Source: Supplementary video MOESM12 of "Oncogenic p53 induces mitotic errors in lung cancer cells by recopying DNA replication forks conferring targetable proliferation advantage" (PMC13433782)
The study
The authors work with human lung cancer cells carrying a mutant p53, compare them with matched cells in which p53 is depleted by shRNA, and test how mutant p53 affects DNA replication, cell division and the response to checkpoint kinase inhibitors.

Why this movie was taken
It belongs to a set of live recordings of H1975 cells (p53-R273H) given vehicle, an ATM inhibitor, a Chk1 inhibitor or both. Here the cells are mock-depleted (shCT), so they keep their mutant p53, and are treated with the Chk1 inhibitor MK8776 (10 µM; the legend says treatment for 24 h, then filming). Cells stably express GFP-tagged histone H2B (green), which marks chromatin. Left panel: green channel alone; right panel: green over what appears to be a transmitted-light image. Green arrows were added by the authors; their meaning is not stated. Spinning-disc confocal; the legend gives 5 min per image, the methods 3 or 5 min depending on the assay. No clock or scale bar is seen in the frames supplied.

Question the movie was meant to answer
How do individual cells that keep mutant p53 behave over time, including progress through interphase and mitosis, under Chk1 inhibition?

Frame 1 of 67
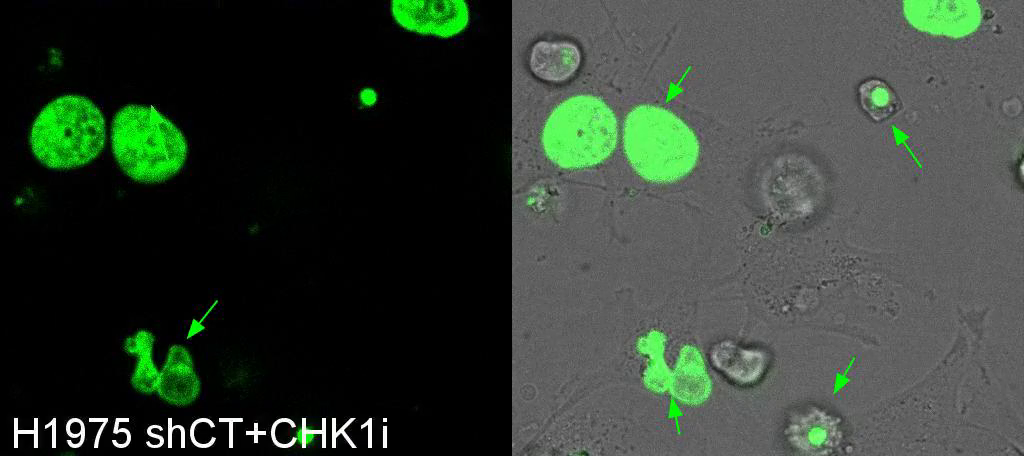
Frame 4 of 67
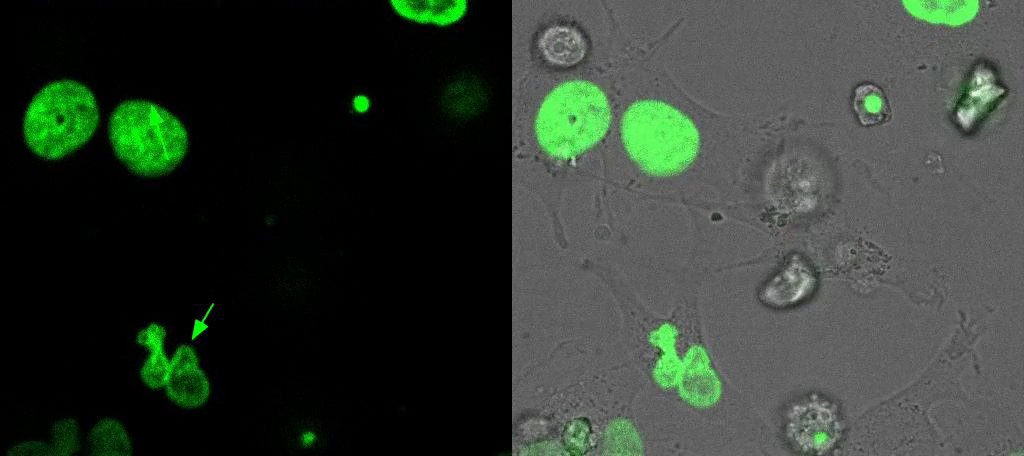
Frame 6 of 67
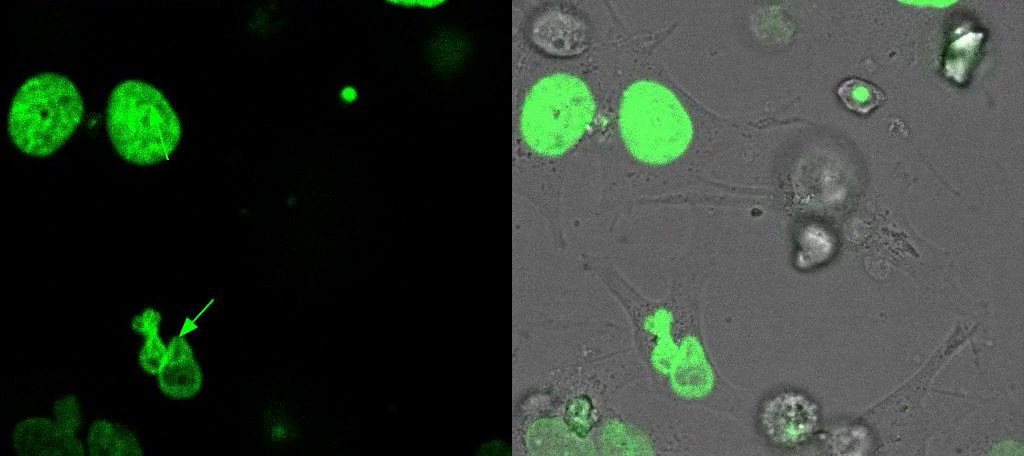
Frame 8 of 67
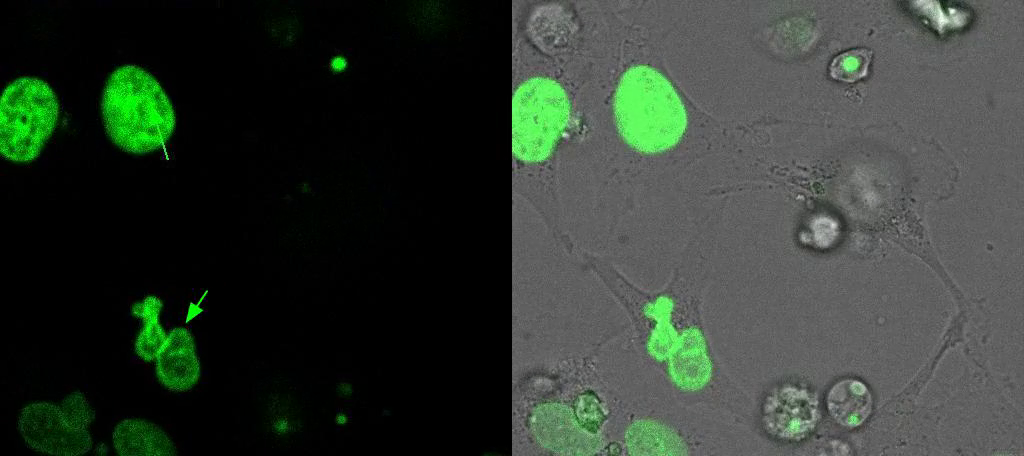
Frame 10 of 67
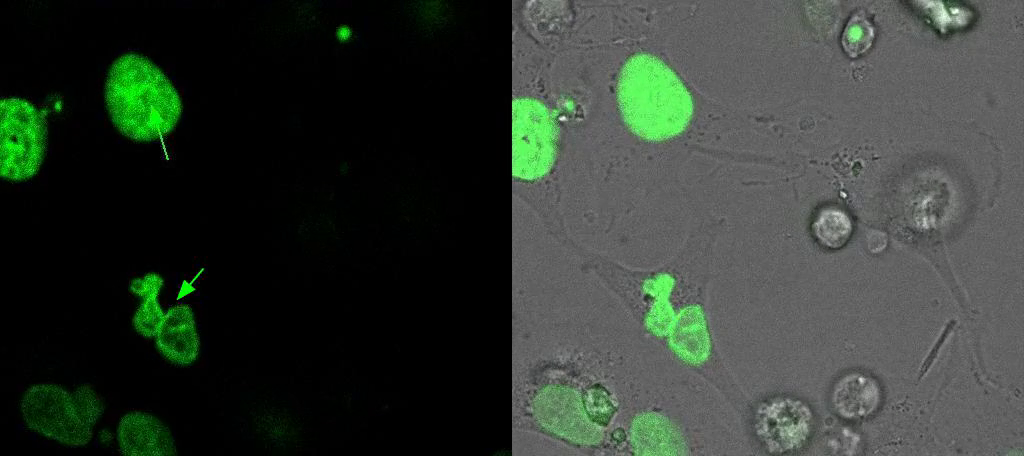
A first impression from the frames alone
One interphase nucleus passes from necked lobes to a rosette to a column without dividing. Seen: two necked, lobed bodies (frame 1) gather into a rosette (about frame 15), resolve into small rimmed compartments (frames 34-49) and become a narrow column within a few frames (49-55) that lasts to the end. H2B never condenses into chromosomes and no gap opens. Known: low lamin A/C, failed mitosis or cytoskeletal imbalance can produce lobed, soft nuclei. Inference: this is a very deformable multilobed nucleus, or several micronuclei-like compartments in one cytoplasm, probably left by an earlier faulty mitosis under Chk1 inhibition. The speed and extent of reshaping hours later are unusual, and a fixed image would have scored three different phenotypes for the same cell.

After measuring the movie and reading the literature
A lobed cancer-cell nucleus refolds without dividing
In one drug-treated lung cancer cell, a cluster of nuclear lobes folds from two necked arms into a compact bunch and then a narrow column, with no visible cell division.

This is one nucleus in one movie: no repeat of the full sequence in five other movies, and 1 of 21 measured tracks. The tests that would establish the cause (z-stack, lamin and tubulin markers, ploidy, the founding mitosis) cannot be run here.

The first reader's description holds. Beside smooth oval nuclei lies a set of lobes: a thin beaded arm touching a larger necked body. In the first quarter the arm folds against the body and the whole becomes a compact bunch. Dark-centred compartments become clearer. Between frames 49 and 57 the bunch draws out into a column, aspect ratio 1.54 to 3.19, and stays so. No turn in the image plane explains it: best overlap for frames 49-55 is 0.62, against 0.83-0.87 for the same nucleus just before and after, and at least 0.90 for the neighbour over six frames. Chromatin never visibly condenses and the cell never rounds.

Not everything points to in-plane folding. The target loses about 16% of its sharpness across the change while the neighbour does not, and its area dips by about a fifth before recovering. Some out-of-plane turning is therefore likely enough to matter. The overlap measure also gives values this low in MOESM13 and MOESM16, partly where nuclei touch.

One phrase needs correcting. The knobbly upper end and large lower lobe can be followed by eye, so this is one set of lobes rearranging, not three forms. The time is uncertain: 5 min per image is stated, but figure labels imply about 9, giving about 40-75 min.

The best explanation is a deformable multilobed nucleus reshaped by the cytoskeleton, probably after an earlier faulty mitosis. Softness, force and origin are inferred. Lobed or bent shape alone does not bring refolding: a scalloped nucleus under ATM inhibitor and a bent one in p53-depleted Chk1i cells hold their shape. Other bent nuclei in that p53-depleted movie do change contour, so no dependence on mutant p53 or the inhibitor is claimed.

The source paper counts multinucleate and micronucleated cells (Fig. 5) and shows Chk1i-arrested nuclei as smooth ovals (Fig. 7); the text and legends searched do not describe refolding. PMC13672370 already reports soft, variably shaped, microtubule-deformed nuclei after mitotic slippage. What remains is a vivid single case of a known kind.

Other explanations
1. Rigid 3D lobed nucleus rolling in one optical plane (about 17%). For: target sharpness falls about 16% from f49 to f57 and the neighbour's does not; area dips and returns. Against: lobes can be followed by eye as they close together and in-plane rigid fit fails. Not excluded without a z-stack.
2. Two cells overlapping (about 8%). For: frame 1 shows two bodies touching at one point. Against: one spread cytoplasm and joint motion for 67 frames. No membrane marker.
3. Slow early apoptosis or nuclear budding (about 7%). For: many dying cells in the field. Against: dying cells round up with small bright H2B balls; this cell stays spread and its H2B does not brighten.
4. Display, drift or splice artefact (under 3%). For: two nuclei vanish at lower left between f29 and f30, so a gap there is possible. Against: the target is continuous there, and f49-57 is a gradual change beside a stable neighbour.
5. Ordinary migration-driven deformation of a dysmorphic H1975 nucleus, with no mitotic error. Falls within the main class and cannot be separated from it. Bent nuclei also deform in MOESM16.

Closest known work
PMC13672370 (EMBO J 2026; opened in passages), the nearest. Same: live H2B imaging of strongly deformed interphase nuclei after failed division; soft nuclei, microtubule forces, rounder in nocodazole, nuclear contours projected over time. Differs: RPE-1, BJ, HCT116 and megakaryocytes; slippage induced and filmed; no Chk1 inhibitor or mutant p53 in the passages read. Left as new: only one example in a Chk1i-treated H1975 cell, and the bunch-to-column refolding late in interphase.
Not opened, search openings only: PMC7502055, PMC9968706 (live fate of micronuclei in H2B-GFP HeLa); PMC2131784 (Chk1 inhibition gives abnormal mitoses in tetraploid tumour cells); PMC5371643 (review of nuclear shapes); PMC9377710 (F-actin and lamin A in bilobed nuclei).

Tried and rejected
- Six-frame rigid overlap across 21 tracks: low values in MOESM16 (0.48, 0.60) and MOESM13 (0.62, 0.67) equal or go below the target's 0.62. Not counted as repeats because nuclei touch or may be dying, but by this measure alone the target is not an outlier.
- Integrated H2B as a test of material loss: arrows and brightness shifts contaminate it.
- Frequency by condition: one such nucleus; not possible.
- Reliable frame clock: labels and stated interval disagree.
- Lower arrowed nucleus, notched at f27-29: partly out of field, gone at f30.
- Z-rolling, lobe connection, softness and microtubule force: no data in these files.

